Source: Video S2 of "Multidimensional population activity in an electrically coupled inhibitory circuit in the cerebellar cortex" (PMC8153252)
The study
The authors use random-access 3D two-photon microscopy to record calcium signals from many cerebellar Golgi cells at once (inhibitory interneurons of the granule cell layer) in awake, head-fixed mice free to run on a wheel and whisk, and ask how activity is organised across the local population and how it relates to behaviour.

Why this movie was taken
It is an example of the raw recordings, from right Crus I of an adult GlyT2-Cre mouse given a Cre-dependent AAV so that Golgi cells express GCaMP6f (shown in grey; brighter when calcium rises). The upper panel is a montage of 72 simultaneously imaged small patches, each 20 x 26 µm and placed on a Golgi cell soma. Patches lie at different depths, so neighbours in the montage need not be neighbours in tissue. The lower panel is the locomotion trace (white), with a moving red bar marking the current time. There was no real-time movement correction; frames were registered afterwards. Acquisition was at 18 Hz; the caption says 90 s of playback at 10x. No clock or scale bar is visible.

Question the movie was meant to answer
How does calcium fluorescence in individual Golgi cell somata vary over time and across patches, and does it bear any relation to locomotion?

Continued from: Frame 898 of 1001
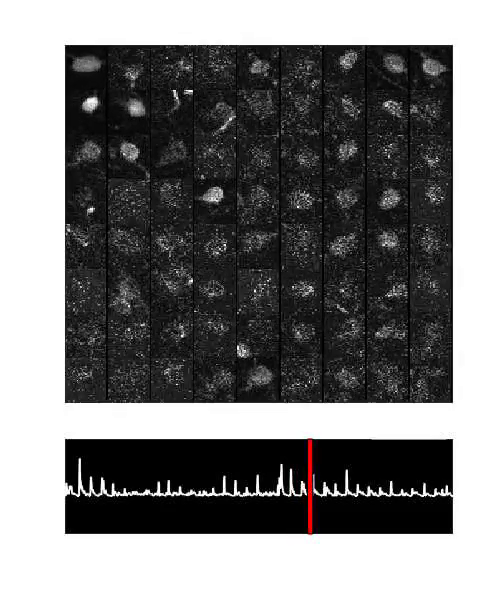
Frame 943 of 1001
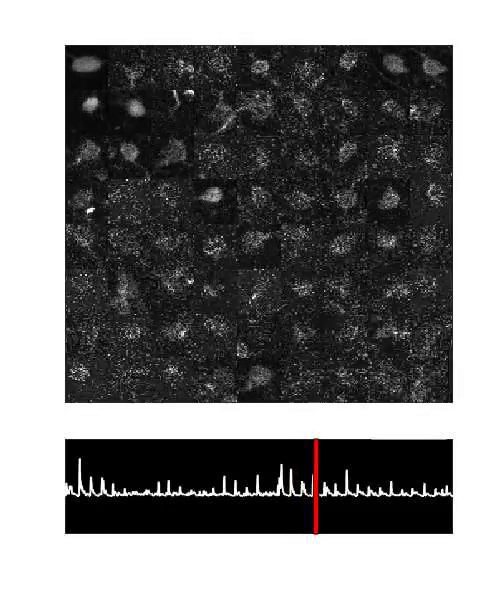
Golgi cells remain in the low state, and an abrupt further dimming near frame 923 is probably not a calcium change. Until frame 921 the population drifts gently down, which fits weak excitatory drive and clearance of the last surge. Then, within about four frames, the well-filled cells that usually resist the shared falls, the soma with the trailing neurite, the teardrop-shaped one and the compact ones, each lose a tenth to a quarter of their signal, and the small soma above the round bottom-row one loses about the same and fades further by frame 941. So rapid a loss in cells that normally change slowly, with little sideways shift, suggests a change of depth or another break in the recording, although it falls off the 86-frame rhythm of earlier steps. The triangular soma hardly changes because it is already near its floor.

The cursor passes over a moderate locomotion peak near frame 917 without any population surge, so wheel movement is not followed at once by recruitment. By frame 943 the triangular soma and several faint cells brighten slightly, but the patch gaps close then, so this may be tissue movement or the start of a late rise.

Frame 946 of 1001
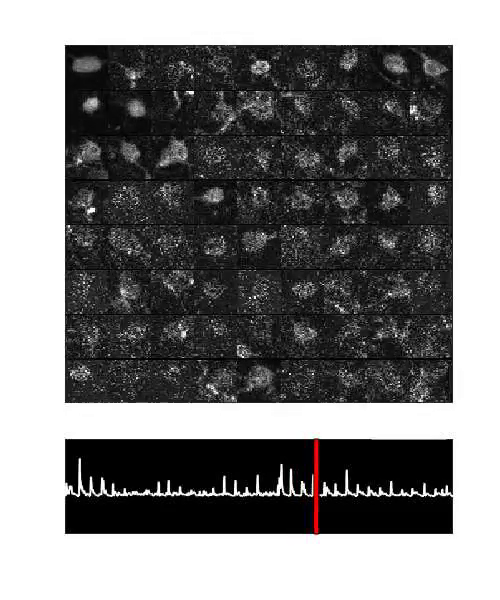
Most Golgi cells show a fresh calcium rise, supporting the earlier suggestion that frame 943 was the start of a late one. The triangular soma is nearly twice as bright by frame 945 as at frame 943, and the soma near the bottom of the montage and most formerly faint cells become clearer with it. Renewed mossy fibre or parallel fibre excitation probably raised their firing. The soma with the trailing neurite and the two compact bright ones also gain, but only slightly, so drive or sensitivity remains uneven, as in the earlier surges.

Patch gaps change and neurites shift at the same step, and the tissue between somata brightens as well, so focus may exaggerate the faint cells' gains. It less easily explains the triangular soma, which rises far more than its surroundings within a preserved outline.

The cursor lies just past the moderate locomotion peak, some 26 frames after its centre. Any link to movement would therefore be delayed, by about 1.4 s if each frame is one 18 Hz acquisition.

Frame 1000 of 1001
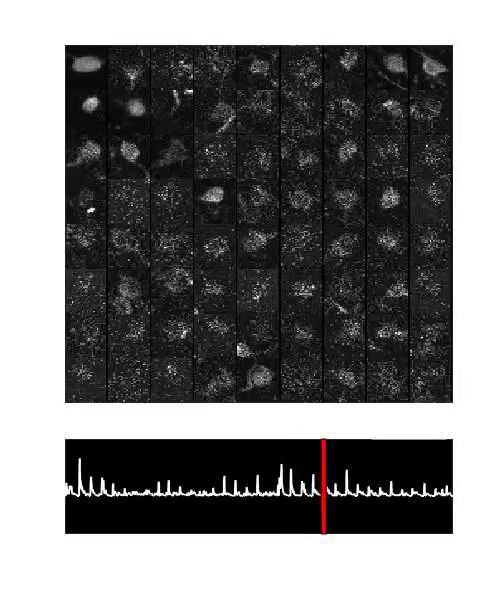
The Golgi cell population lets its late rise decay, and no new surge follows. The triangular soma is still raised at frame 955, then fades to dim by frame 973 and stays low. The soma near the bottom of the montage and most faint cells lose signal over the same stretch, while the round soma in the bottom row, which rises later than the triangular one, declines more slowly. Firing has probably slowed as excitation waned, letting calcium clear. The triangular cell's decline takes about as many frames as after earlier surges, which suggests that similar clearance sets its pace.

The teardrop-shaped soma flickers up near frames 961 and 991, but by no more than its usual variation, so it shows no clear activation of its own. The compact cells rise a little until about frame 960 and then drift down. The small soma at the edge of its patch is visible throughout, so its disappearance near frame 941 was temporary; it returned with the others.

Patch gaps change after frame 946 but then hold, so later changes in well-outlined cells are probably real. The cursor sits in a low stretch and reaches a small locomotion peak only at the end, without a surge. Across the movie, shared rises with uneven and staggered participation dominate, and wheel movement sometimes accompanies them without reliably predicting them.

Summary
Golgi cells inhibit granule cells with GABA; their own drive comes from mossy and parallel fibres, and gap junctions couple neighbours. Here GCaMP6f shows most somata sharing repeated calcium rises, which probably reflect common excitation, while each cell takes part to a different degree. Frame 1 is already in a raised state.

Shared rises follow near frames 15, 37, 47 and 189 to 197. Large surges come at 323 to 347, 499 to 550, 593 to 605 and 625 to 643, and others at 683, 755, 850 to 861 and 945. In each, about 40 to 65 of 72 patches gain against their surroundings. Between them the population sinks to lows, as at 835. The large triangular soma swings most. The teardrop-shaped soma and two compact bright ones rise less and some frames later, as at 345 and 511.

Several shared falls are too abrupt for calcium clearance and touch even steady cells. They recur about every 86 frames (near 41, 127, 213, 299, 473, 559, 645, 731), so they probably mark breaks between recording segments. The frame interval is uncertain; 18 Hz per frame would give the triangular soma decays of about 0.6 to 0.8 s, plausible for GCaMP6f.

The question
The movie answers partly. Somatic calcium varies clearly within cells, and most patches rise together, but with unequal size and timing. Clear opposition between cells is not established.

The relation to locomotion is weak and inconsistent. Surges near 323, 499, 679, 753, 847 and 943 begin at or within some 26 frames after a wheel-movement peak. However, those near 15, 47, 189 and 593 come in low stretches, and the peak near 237 brings no rise. Population signal and wheel trace correlate best (about 0.28) with calcium some 20 frames later, only just beyond what shuffled timing gives. Whisking is not shown. Patch gaps often close during surges, so brain movement accompanies them; it and the recording breaks affect faint cells most. Shared rises also dominate the authors' other Golgi cell montage movie, without such abrupt falls.

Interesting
1. The teardrop-shaped and compact somata lag the triangular one by roughly 6 frames and change less (325 to 345, 499 to 511). They could receive later or longer input, clear calcium more slowly, hold more sensor, or be another GlyT2-positive type such as Lugaro cells. Moderately sure of the lag, unsure of the cause. Test with motion-corrected, segment-by-segment correlations, then subtype staining or paired recordings.

2. Wheel-movement peaks recur roughly every 86 frames, the same spacing as the abrupt falls, and usually lie 10 to 30 frames after one. The recording may be made of repeated trials in which something at a fixed time, perhaps a stimulus, makes the mouse move. Fairly sure of the spacing, unsure of the stimulus. Test by aligning calcium, whisking and stimulus logs, with shuffled controls.

3. The triangular soma stays high longest after frame 501 and swings more than its neighbours. It may receive stronger drive, fire more, or express the sensor differently; its flat top from 501 to 525 is partly the display limit. Fairly sure of the large swings, unsure of the cause. Test with unclipped, baseline-normalised traces, a structural red marker and targeted electrical recording.

